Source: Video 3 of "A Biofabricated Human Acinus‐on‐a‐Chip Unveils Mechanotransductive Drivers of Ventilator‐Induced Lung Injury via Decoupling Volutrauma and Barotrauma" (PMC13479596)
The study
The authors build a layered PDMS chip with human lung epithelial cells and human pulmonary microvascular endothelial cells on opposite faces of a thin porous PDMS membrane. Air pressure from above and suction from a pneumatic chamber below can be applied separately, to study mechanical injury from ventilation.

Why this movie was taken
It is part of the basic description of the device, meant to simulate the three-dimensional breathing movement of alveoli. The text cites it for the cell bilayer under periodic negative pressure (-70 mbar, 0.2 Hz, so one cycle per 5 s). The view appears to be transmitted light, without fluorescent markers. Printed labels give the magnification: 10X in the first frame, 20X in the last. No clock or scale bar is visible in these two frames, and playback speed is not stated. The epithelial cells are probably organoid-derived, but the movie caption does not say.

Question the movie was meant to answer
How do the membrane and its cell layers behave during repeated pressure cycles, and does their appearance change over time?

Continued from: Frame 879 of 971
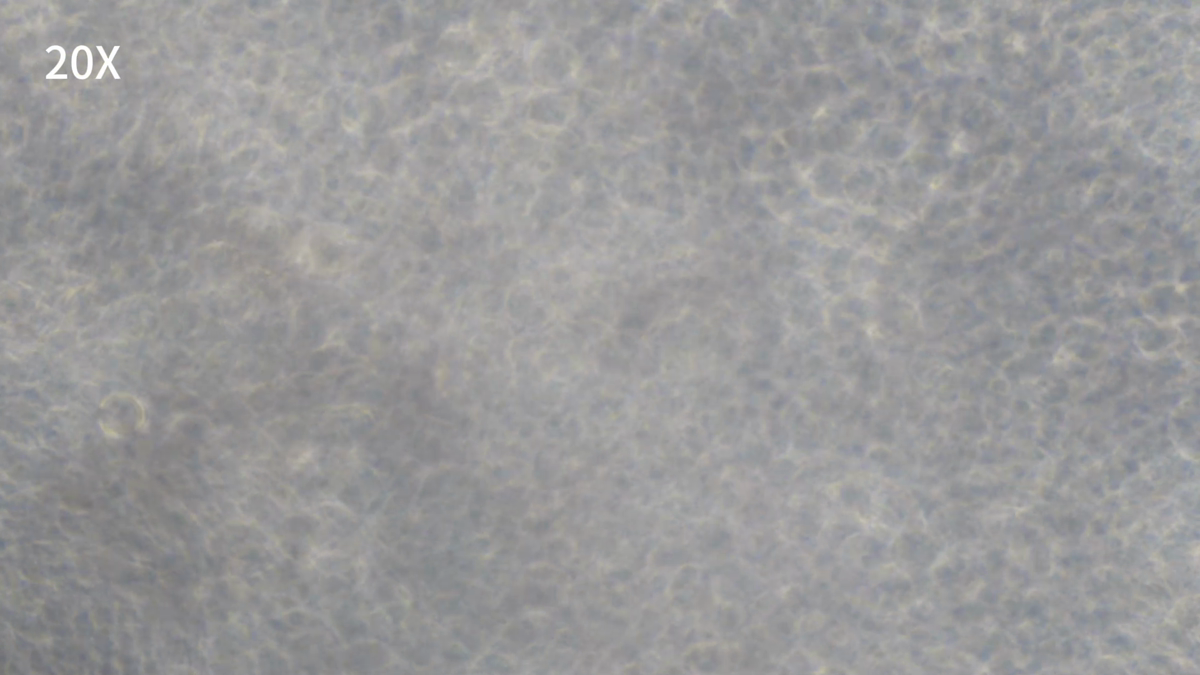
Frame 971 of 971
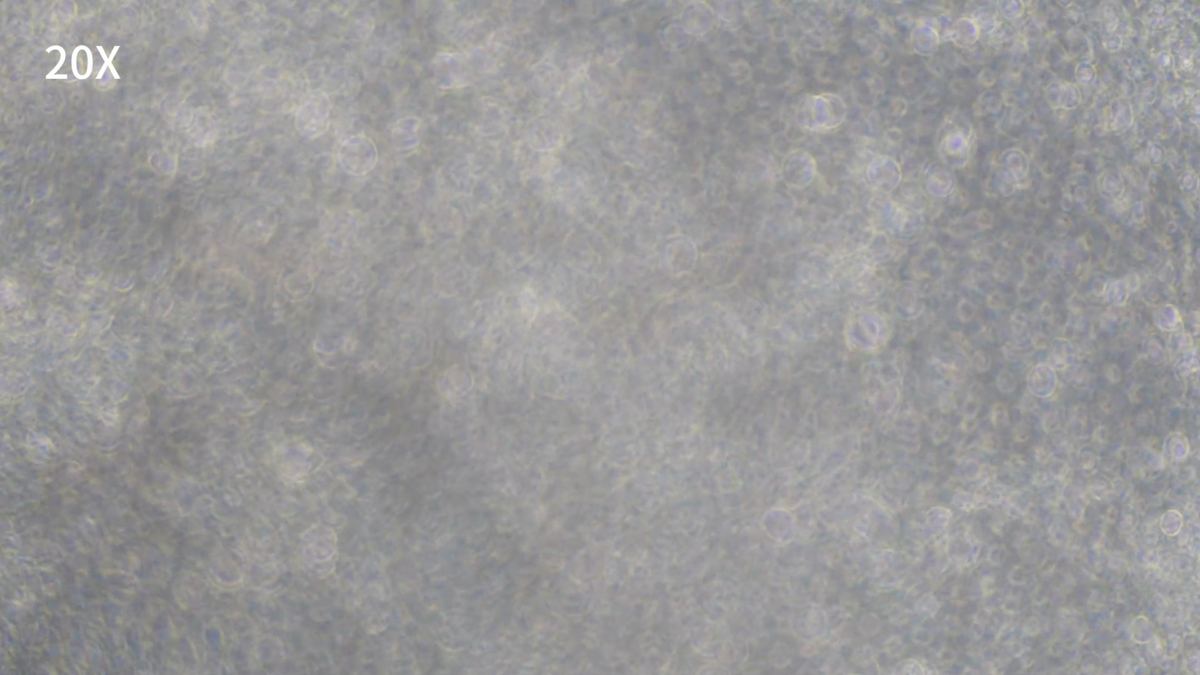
The bilayer goes through another cobblestone dome, passes flat and is close to the blurred-centre turning point as the movie ends, so this last return is unseen. The cobblestone fades and firms symmetrically around its turn, then sharpens through the wormlike texture into the flat passage. There the hexagonal pore array and cell borders stand out before the middle blurs. The equal pace out and back points to an outside drive with elastic return rather than active cell contraction. Which dome is suction is not recorded.

The round bodies widen into faint rings as the sheet moves on, which fits defocus rather than swelling, so the apparent size of the "large" bodies noted earlier is unreliable. One ring beside the shaded area sharpens just before the pores, while most bodies sharpen after them, so they probably sit on opposite faces. If most are rounded epithelial cells on the air side, the blurred-centre dome points toward the blood side, as suction would pull it; that is a guess.

Across the cycles shown, the layers are stretched on both sides of flat and return each time, with no visible tear, peeling or progressive change. Junction integrity, leakiness and delayed injury remain untested.

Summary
The chip models the alveolar wall: lung epithelium and microvascular endothelium share a thin, porous PDMS membrane, flexed together as breathing would do. The sheet swings smoothly, passing the same position about every 150 frames. That is the stated 5 s if playback is real time at 30 frames per second. It alternates between a soft-cobblestone dome (turns near 197, 347 and 497 at 10X; 605, 755 and 905 at 20X) and a blurred-centre dome (271 and 421; 678 and 829). Between them it passes a sharp, nearly flat position (239, 303, 389; 647, 709, 797). In both domes cells spread outward from the centre while the anchored edge and rim hardly move. Central stretch relative to flat is about 4.5% at 10X; the pore array at 20X gives about 5 to 7%. The cells are thus stretched twice per cycle. Matched positions look nearly identical from cycle to cycle, and no tear or peeling appears. Much of the apparent change in cell shape is focus.

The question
Mostly answered for motion. The membrane and its cells move together, out of plane and radially, and return after each cycle (10X: 151-565; 20X: 567-971). Appearance changes strongly within a cycle, but I see no progressive change over about three cycles at each magnification. Motion out and back is nearly symmetric, with no sign of holds or slow settling. The stretch lies at or just below the 5-12% linear strain called physiological for alveoli [PMC6360510], but it is projected and blur-limited. The movie cannot give pressure phase, absolute height, junction damage, leakiness or later injury. The paper's staining movie shows polygonal epithelium and elongated endothelium, so the cobblestone is probably epithelium, but the layers are not labelled here.

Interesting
1. The sheet is stretched on both sides of flat, so cells may feel about 0.4 Hz stretch from a 0.2 Hz pressure cycle. Confidence in two stretches per cycle is good; the cause is unknown, perhaps a sheet that starts bowed or liquid carrying it past flat. Log pressure with side-view or confocal height, with and without cells, then image calcium or YAP.

2. Many round bodies come into focus just past flat (655, 705, 805, 853), probably on one face, distinct from the regular pore dots. The staining movie shows rounded E-cadherin-positive cells above the epithelial sheet, so some may be such cells; dying cells, vesicles or debris remain possible. They are probably attached. Confocal stacks with viability and caspase-3 stains, with and without cycling, would test this.

3. Clumps sit at the window's edge (151, 359), where outward movement falls to zero and the sheet should bend most. Cells may pile up or be injured there, but seeding could equally cause it, so confidence is low. Compare static chips, and map strain from the pores alongside ZO-1, VE-cadherin and death markers by radius.

